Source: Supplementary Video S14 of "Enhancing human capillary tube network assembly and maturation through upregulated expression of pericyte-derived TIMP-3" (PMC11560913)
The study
The authors culture human umbilical vein endothelial cells, alone or with human brain vascular pericytes, in 3D type I collagen gels in serum-free medium with defined growth factors. The pericytes carry a doxycycline-inducible transgene for TIMP-3, a metalloproteinase inhibitor. The authors test what raising pericyte TIMP-3 does in this capillary assembly assay.

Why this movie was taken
It shows the early period of a co-culture with doxycycline added (1 µg/mL in the methods), so that TIMP-3 is induced. Single panel: brightfield overlaid with GFP fluorescence. Green marks the GFP-labelled pericytes; it does not report TIMP-3 level. Endothelial cells are unlabelled and seen only in brightfield. 10x objective, one image every 15 min, 0-56 h; no clock is printed ("No timestamp data"). Scale bar 100 µm.

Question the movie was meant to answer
How do endothelial cells and green pericytes behave, and how are they arranged relative to each other, over the first 56 h with doxycycline?

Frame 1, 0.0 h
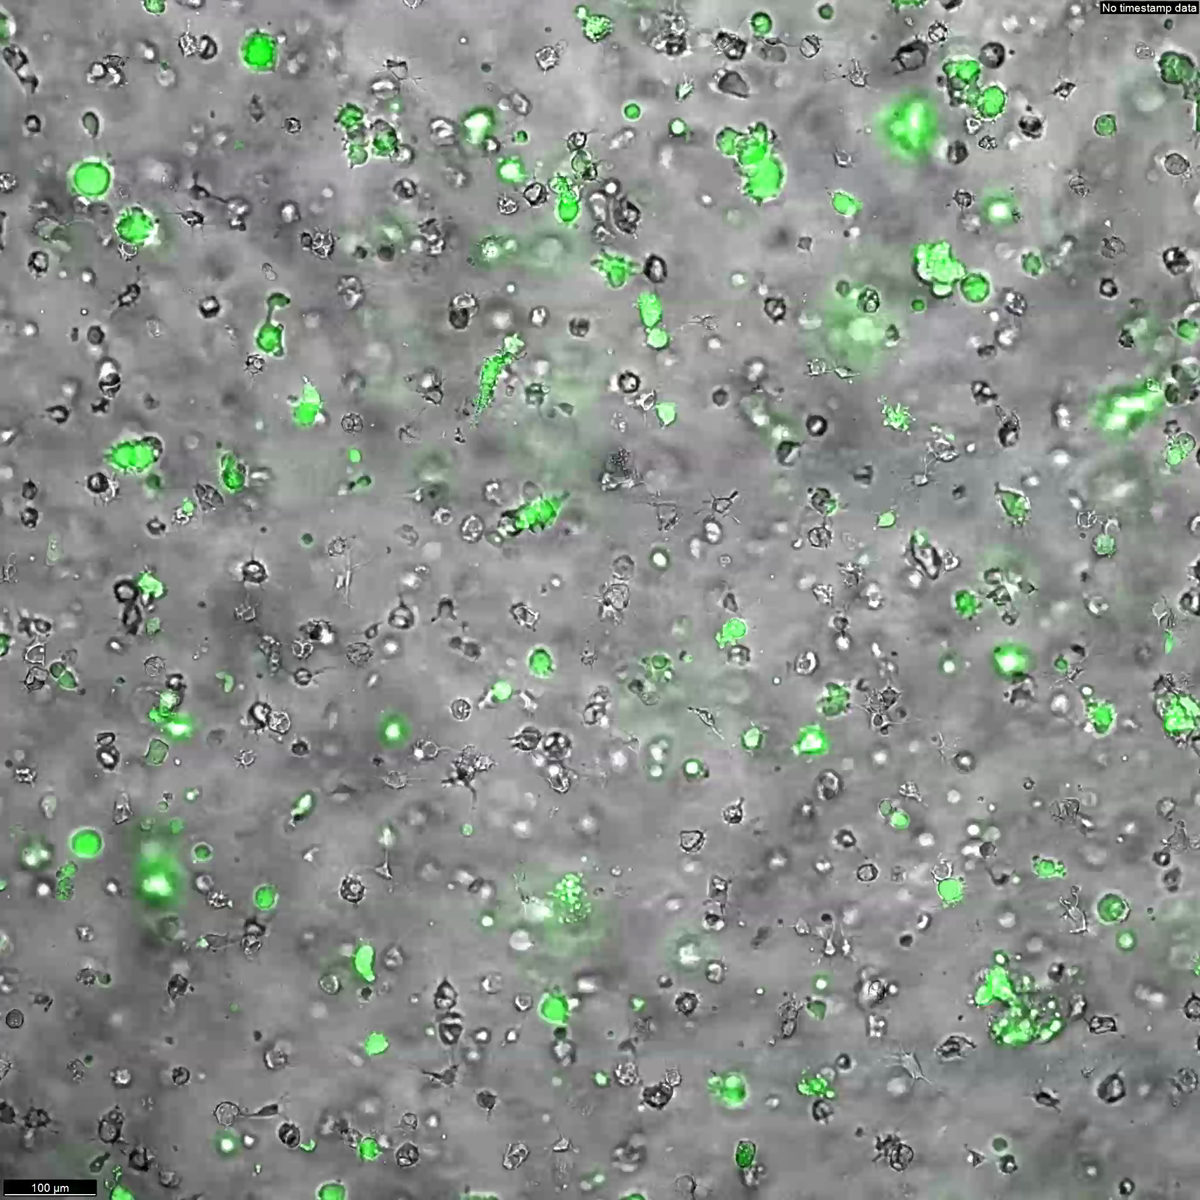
This is a capillary assembly culture: unlabelled human endothelial cells and GFP-labelled brain pericytes, embedded together in type I collagen with defined growth factors. In related cultures, endothelial cells grip collagen through integrins, form and fuse intracellular vacuoles into lumens, and use the membrane protease MT1-MMP to clear tunnels in the matrix. Pericytes, drawn by endothelial factors such as PDGF-BB, move into those tunnels, lie along the tubes and help build basement membrane. TIMP-3 inhibits MT1-MMP and related proteases. Pericytes normally supply it to help stabilise tubes, so inducing extra TIMP-3 from the start tests whether early inhibition hinders tunnelling, lumen formation or pericyte migration. GFP identifies the pericytes but does not show how much TIMP-3 they make.

At this point the two populations are mixed but not yet organised. Endothelial cells are mostly single and rounded, or in small groups, with no continuous cords or clear tubes. Some already send thin spikes into the collagen, so attachment and probing have begun. Pericytes are scattered among them, many round or ruffled, a few elongated and some clumped, and none lines an endothelial tube. Some contacts probably reflect chance seeding, and blurred cells lie at other gel depths.

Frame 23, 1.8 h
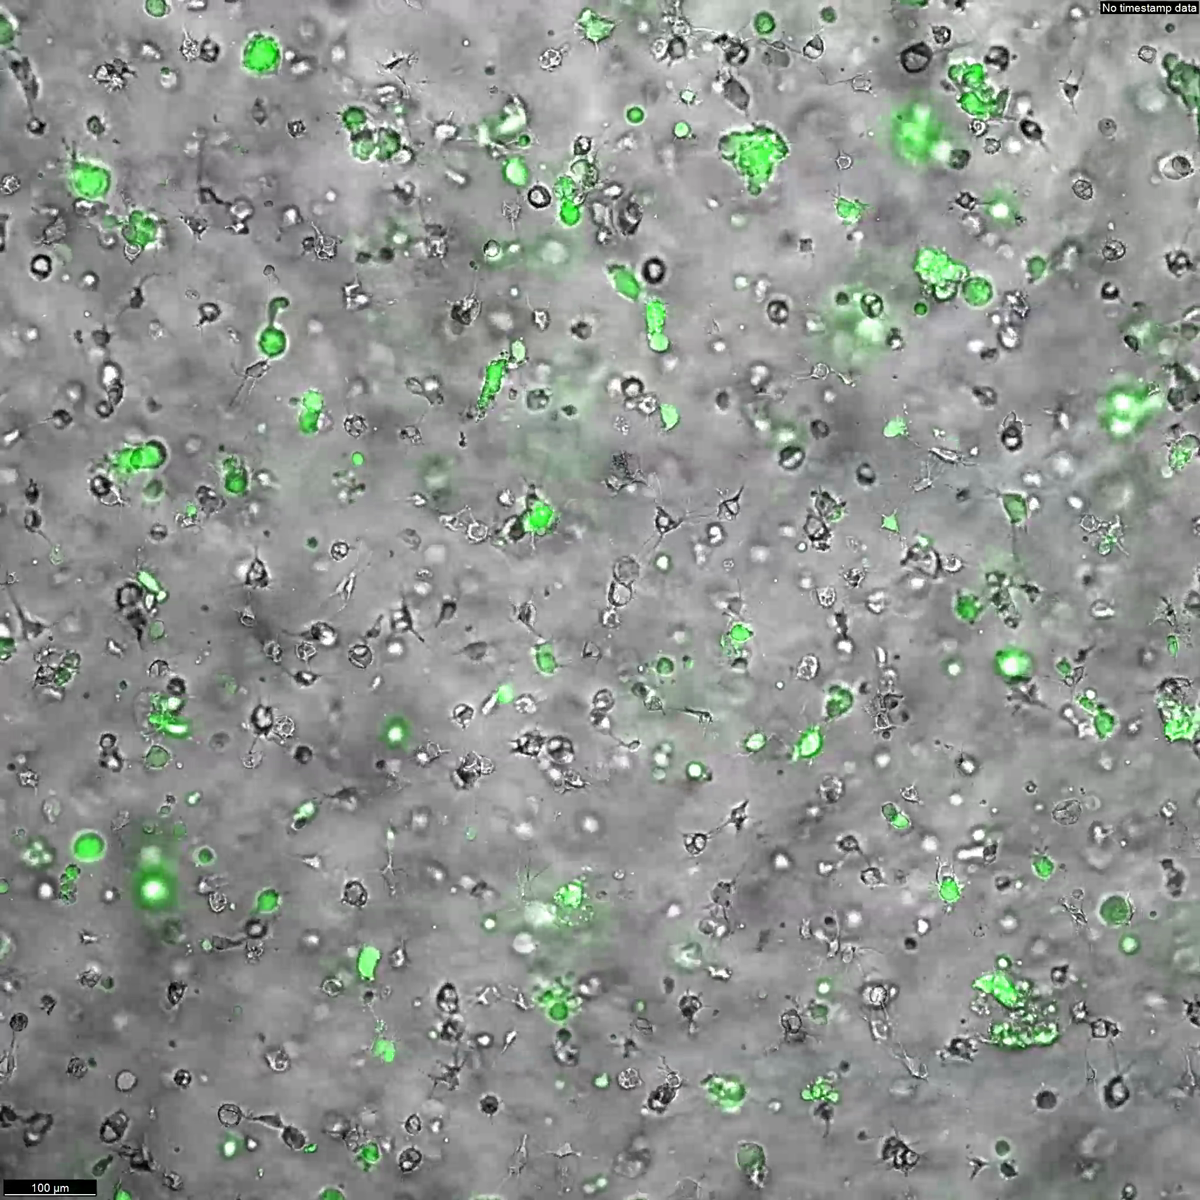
The endothelial cells are moving from attachment into active probing. More of them have lost their round outline and become angular or drawn out, with longer thin processes, and a few neighbours now appear joined by fine strands where they were separate before. Integrin grip on collagen and Rac/Cdc42-driven actin assembly probably power this; in related cultures such contacts precede multicellular cords. I see no clear lumen or tunnel yet.

The pericytes change shape more than position. One smooth, round cell has become ruffled, a large clump has been remodelled into a more compact, lobed mass, and an elongated cell has drawn in. One pericyte has long fine processes reaching into the gel, while others remain round. None is aligned along endothelial cells.

Early spreading therefore proceeds with doxycycline present. This says little about TIMP-3: newly induced protein probably needs hours to accumulate, and spreading and probing may need less MT1-MMP activity than tunnelling does.

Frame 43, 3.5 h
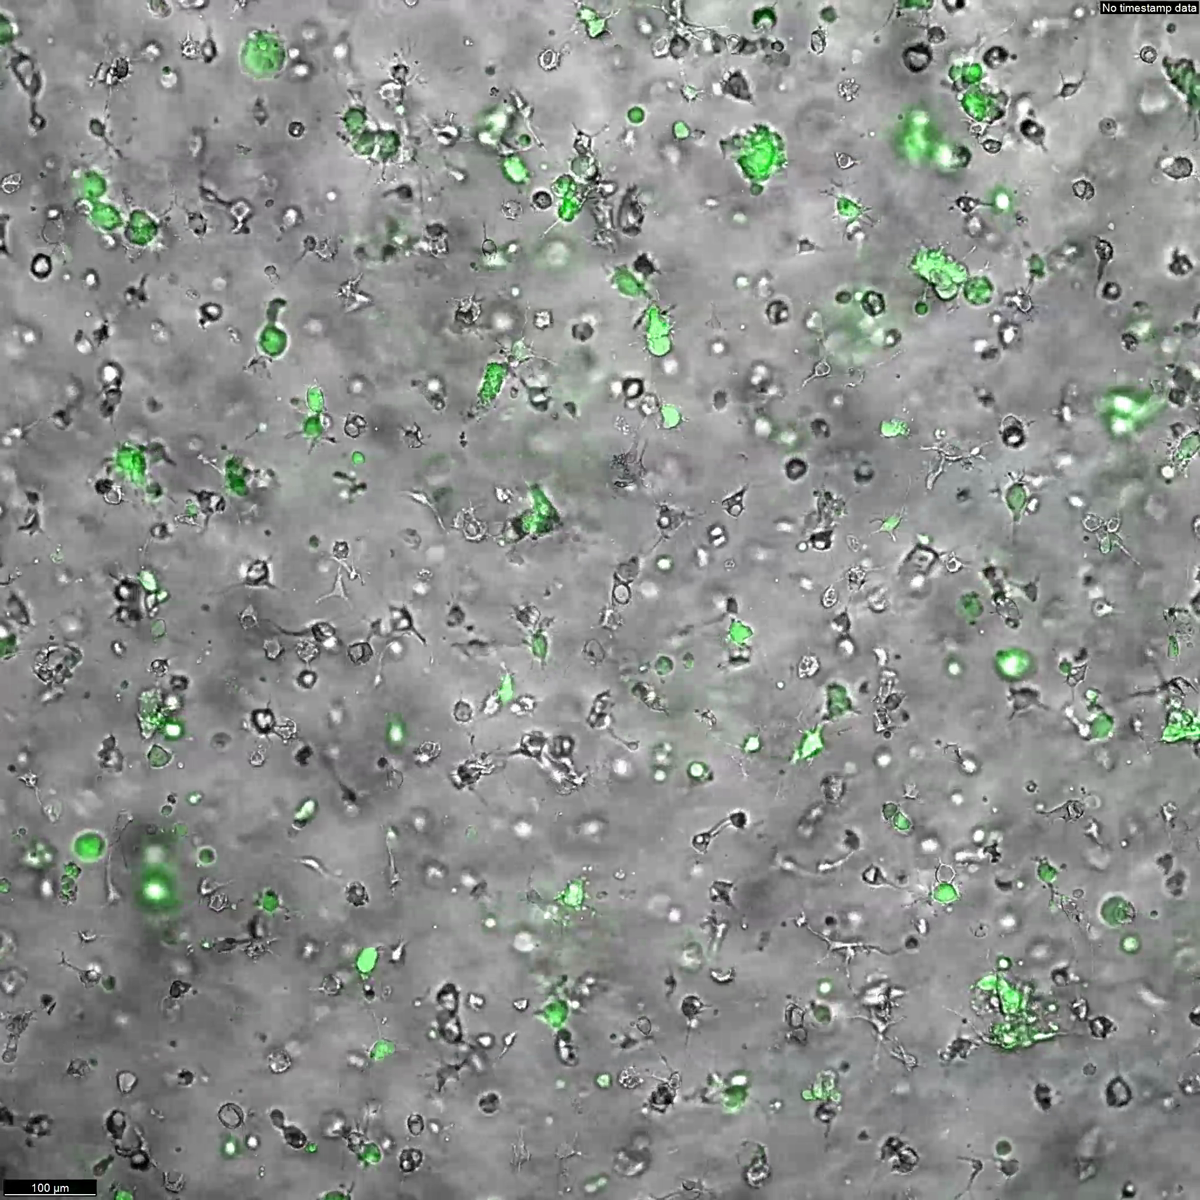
The endothelial cells are now building longer, branched protrusions and testing contacts, but have not yet assembled cords. Several have changed from spiky bodies into forked or slender cells, and a few small groups form short, irregular chains. Contact is still provisional: one pair joined by a fine strand earlier is less clearly linked now. Branching probably reflects actin-driven tips competing for grip on collagen fibres. One angular cell has a clearer pale centre, which could be an early vacuole, but brightfield refraction could look the same; I see no definite lumen.

The pericytes are starting to engage the matrix too. Compact clumps have sprouted fine radial spikes, and one large clump has loosened its outline, bulging rounded lobes beside a round pericyte that has adjoined it from the start. Most stay close to where they were embedded, and none lies along an endothelial chain, so recruitment is not evident. Protrusion continues in both populations with doxycycline present, but without the matched control this cannot exclude a slower rate.

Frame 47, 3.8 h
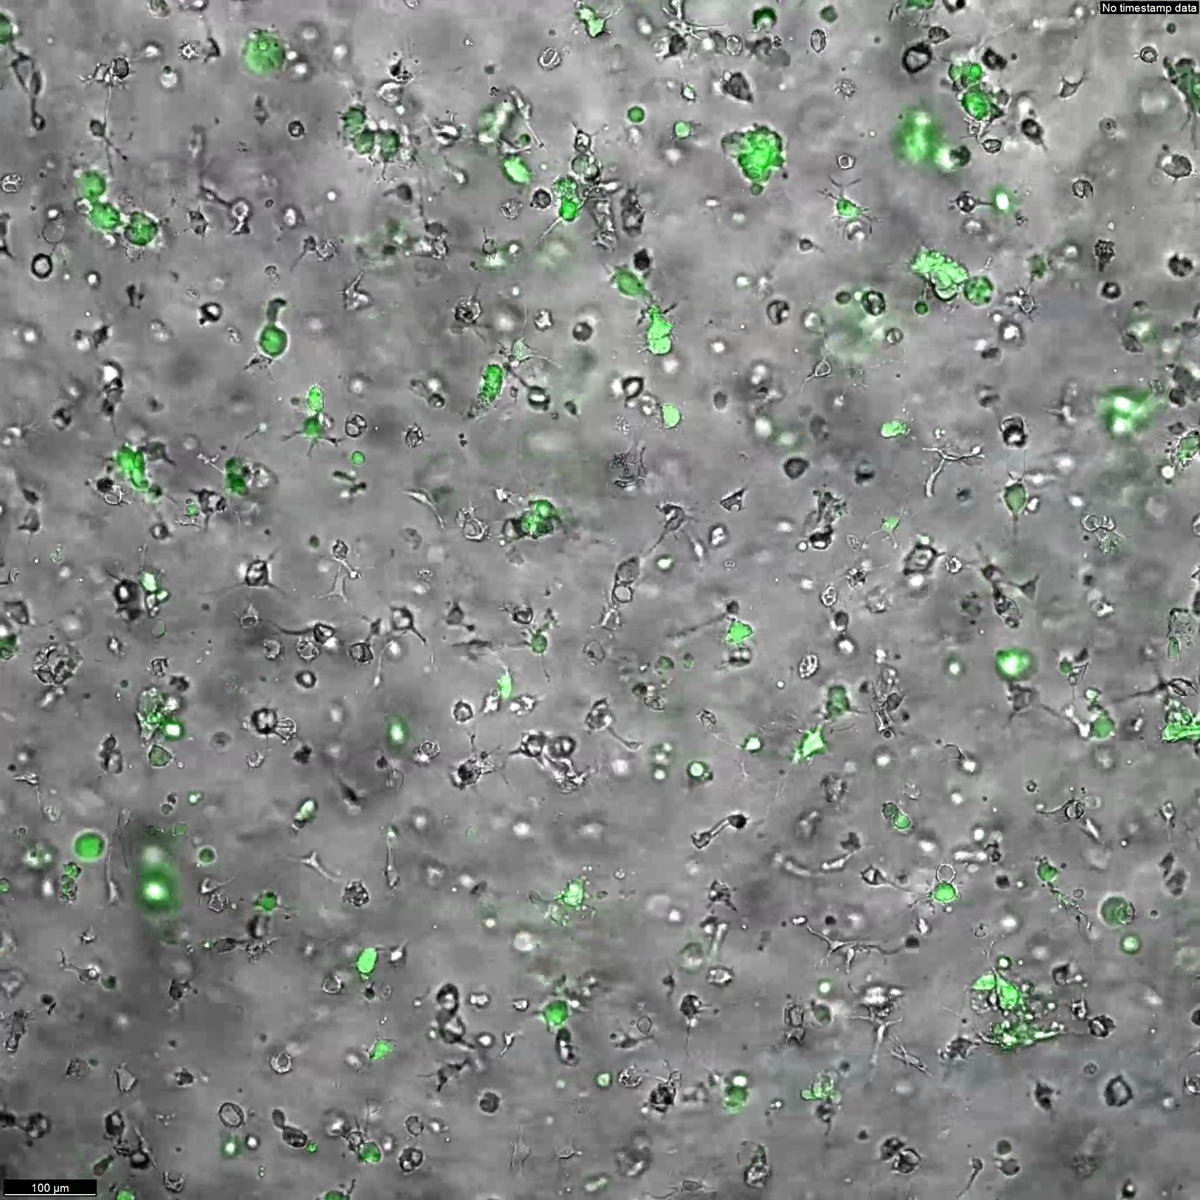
The endothelial cells are extending and withdrawing protrusions at the same time, so early network building is still exploratory. Within about 15 minutes, one slender cell has pulled in its tail and become compact and ruffled, and a small cluster has lost its long process. Elsewhere, a cell above a short chain now sends a process down toward it, and another has become forked, while the most branched cell keeps its arms. Probably only processes that grip collagen or a neighbour well enough to resist actomyosin contraction are kept; a process drifting out of focus could mimic some of the losses.

The pericytes are just as changeable. A peaked, elongated pericyte has contracted into a compact, lobed body, while a long, unlabelled-looking process now reaches one spiky pericyte; I cannot tell which cell owns it. Most pericytes stay in place, and none is spreading along an endothelial chain. I see no definite lumen, and this rapid remodelling does not yet reveal a TIMP-3 effect.

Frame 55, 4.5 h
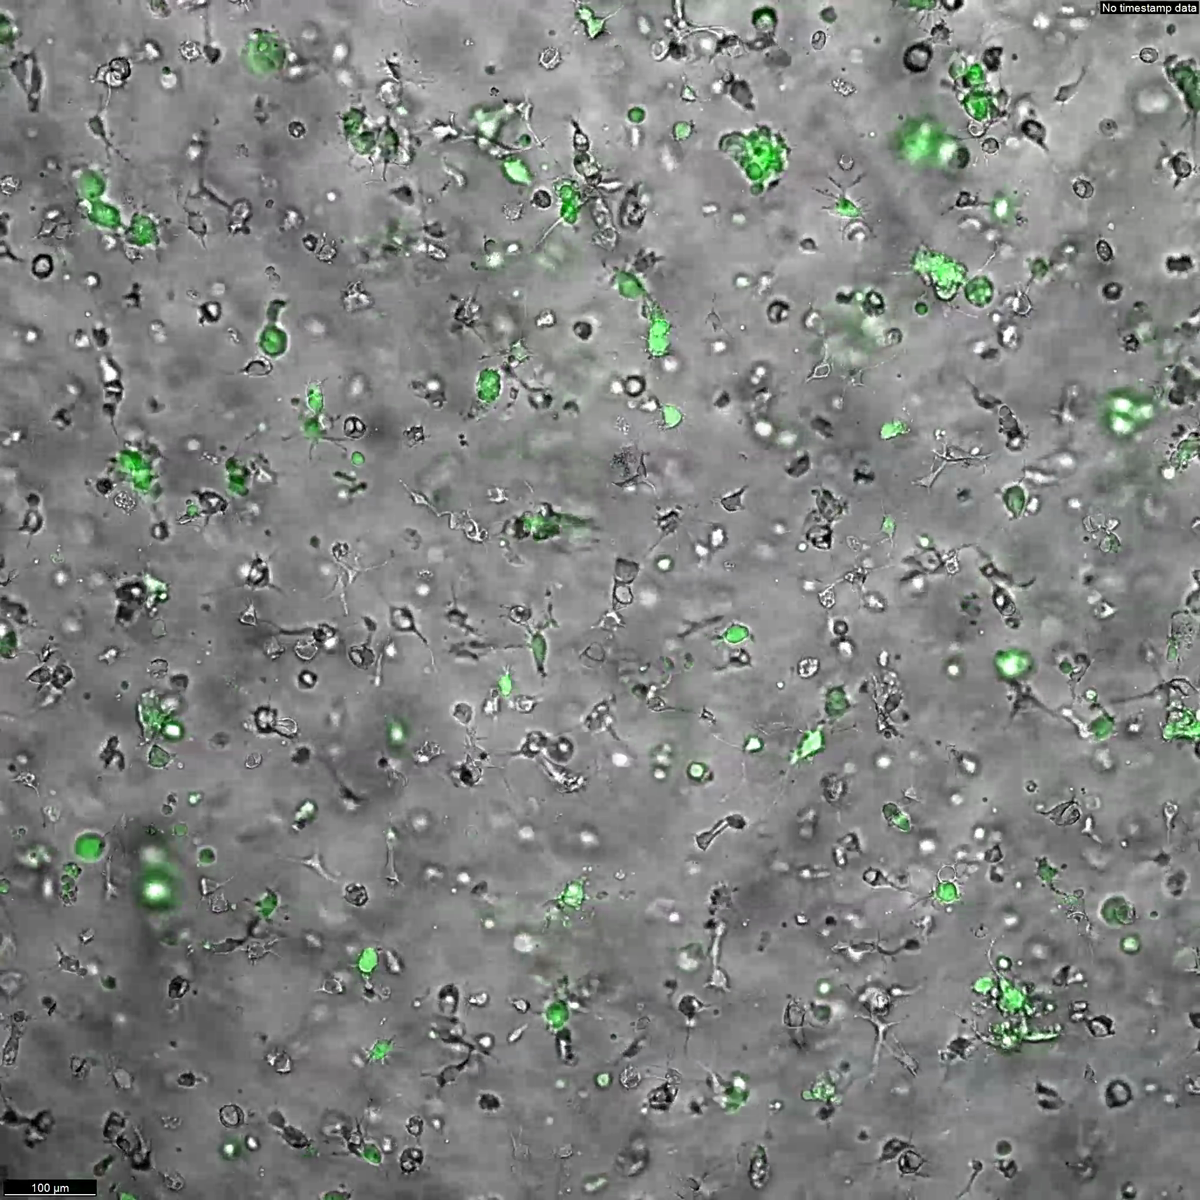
The endothelial cells are becoming polarised, and some contacts are lasting longer, though protrusions still turn over. A compact, nearly round cell held its shape for most of this interval, then quickly drew out and sent a process into the collagen. An angular cell with a pale centre spread gradually and lost its sharp outline, now lying in an irregular, finely linked group with its neighbours. If this is the cell I flagged at 3.5 h, the change weakens the vacuole reading. The most branched cell keeps its main arms, probably because they are well anchored to collagen. I still see no definite lumen.

The pericytes respond unevenly: one near an endothelial group has stretched into a spindle and a clump has elongated along one axis, while a peaked pericyte has smoothed into an oval. An unlabelled process now reaches toward another pericyte, but contact is uncertain and no pericyte lines a chain. Doxycycline has therefore not stopped elongation by this stage; matrix tunnelling remains untested.

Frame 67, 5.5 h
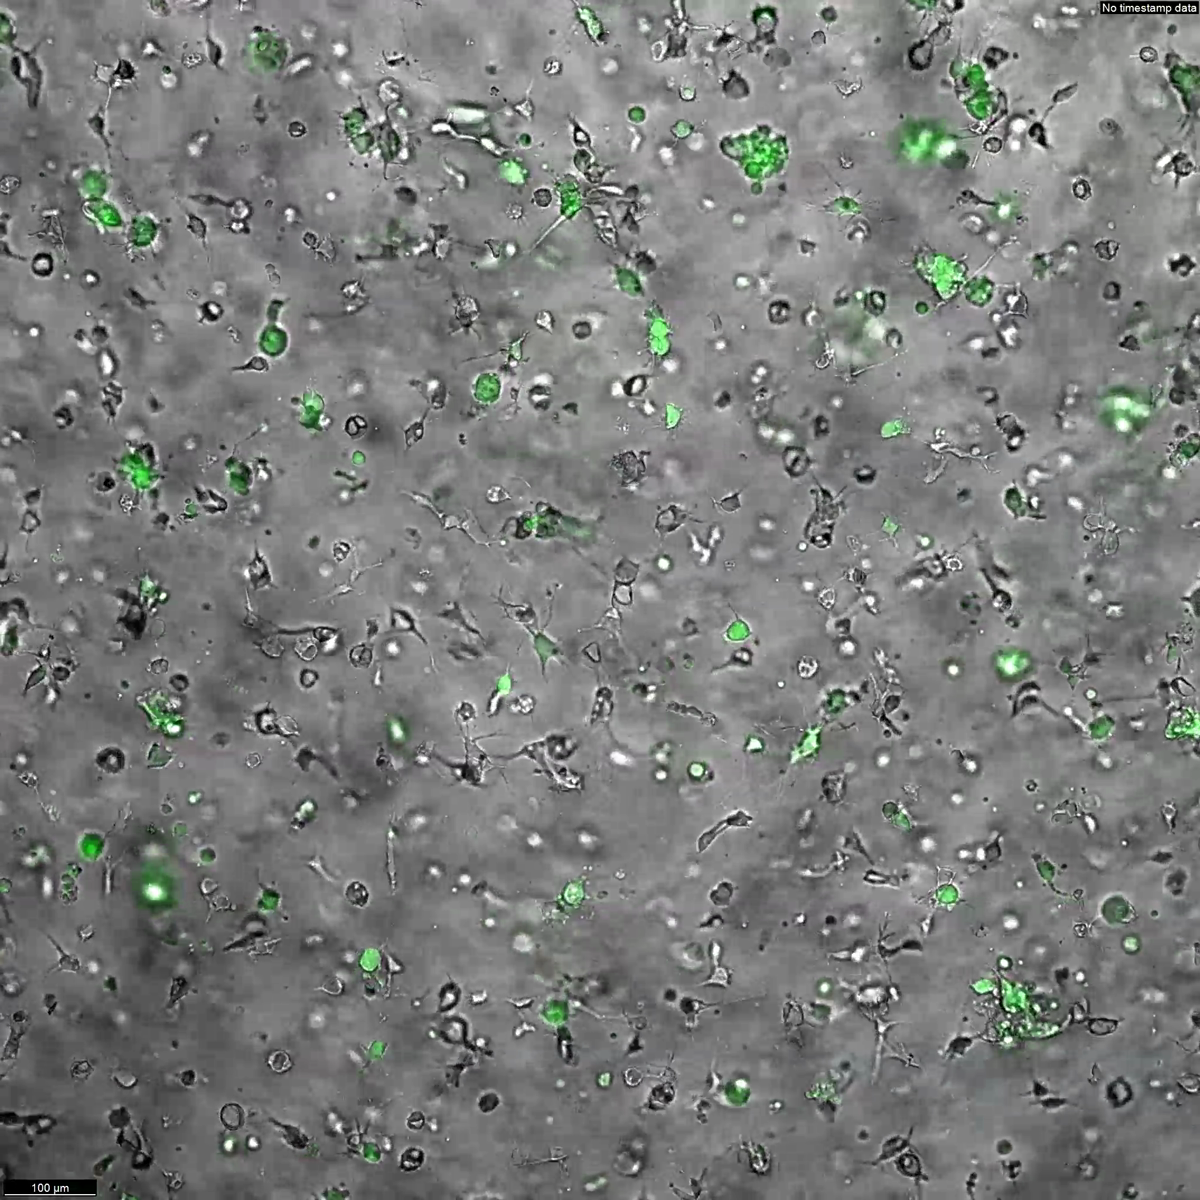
The endothelial cells are beginning to link into small multicellular groups, although single arms still come and go. One cluster that was a set of separate bodies now has several processes bridging neighbours, and another small group has gradually stretched along one axis. Near a deep, blurred pericyte, an unlabelled cell sends out a long, thin process late in the interval. Neighbours probably pull on and align collagen between them, guiding further growth. The most branched cell keeps its arms for most of the hour, then shortens its lower one, weakening my inference of lasting anchorage.

A long, smooth-edged body beside a pericyte now has a pale interior. It could be an early vacuole or lumen, but overlapping GFP and refraction leave this unresolved.

The pericytes remain mostly in place: the spindle-shaped one near endothelial cells has become angular, with longer processes in which GFP is barely visible, while another has withdrawn into a ruffled body. Contacts are local, and I see no pericyte lining a cord. Total GFP signal has by now fallen to about a third of its starting value, and even motionless round bodies have lost about half, so much of the dimming is probably bleaching or display. A thin pericyte could therefore pass for an unlabelled endothelial cell.

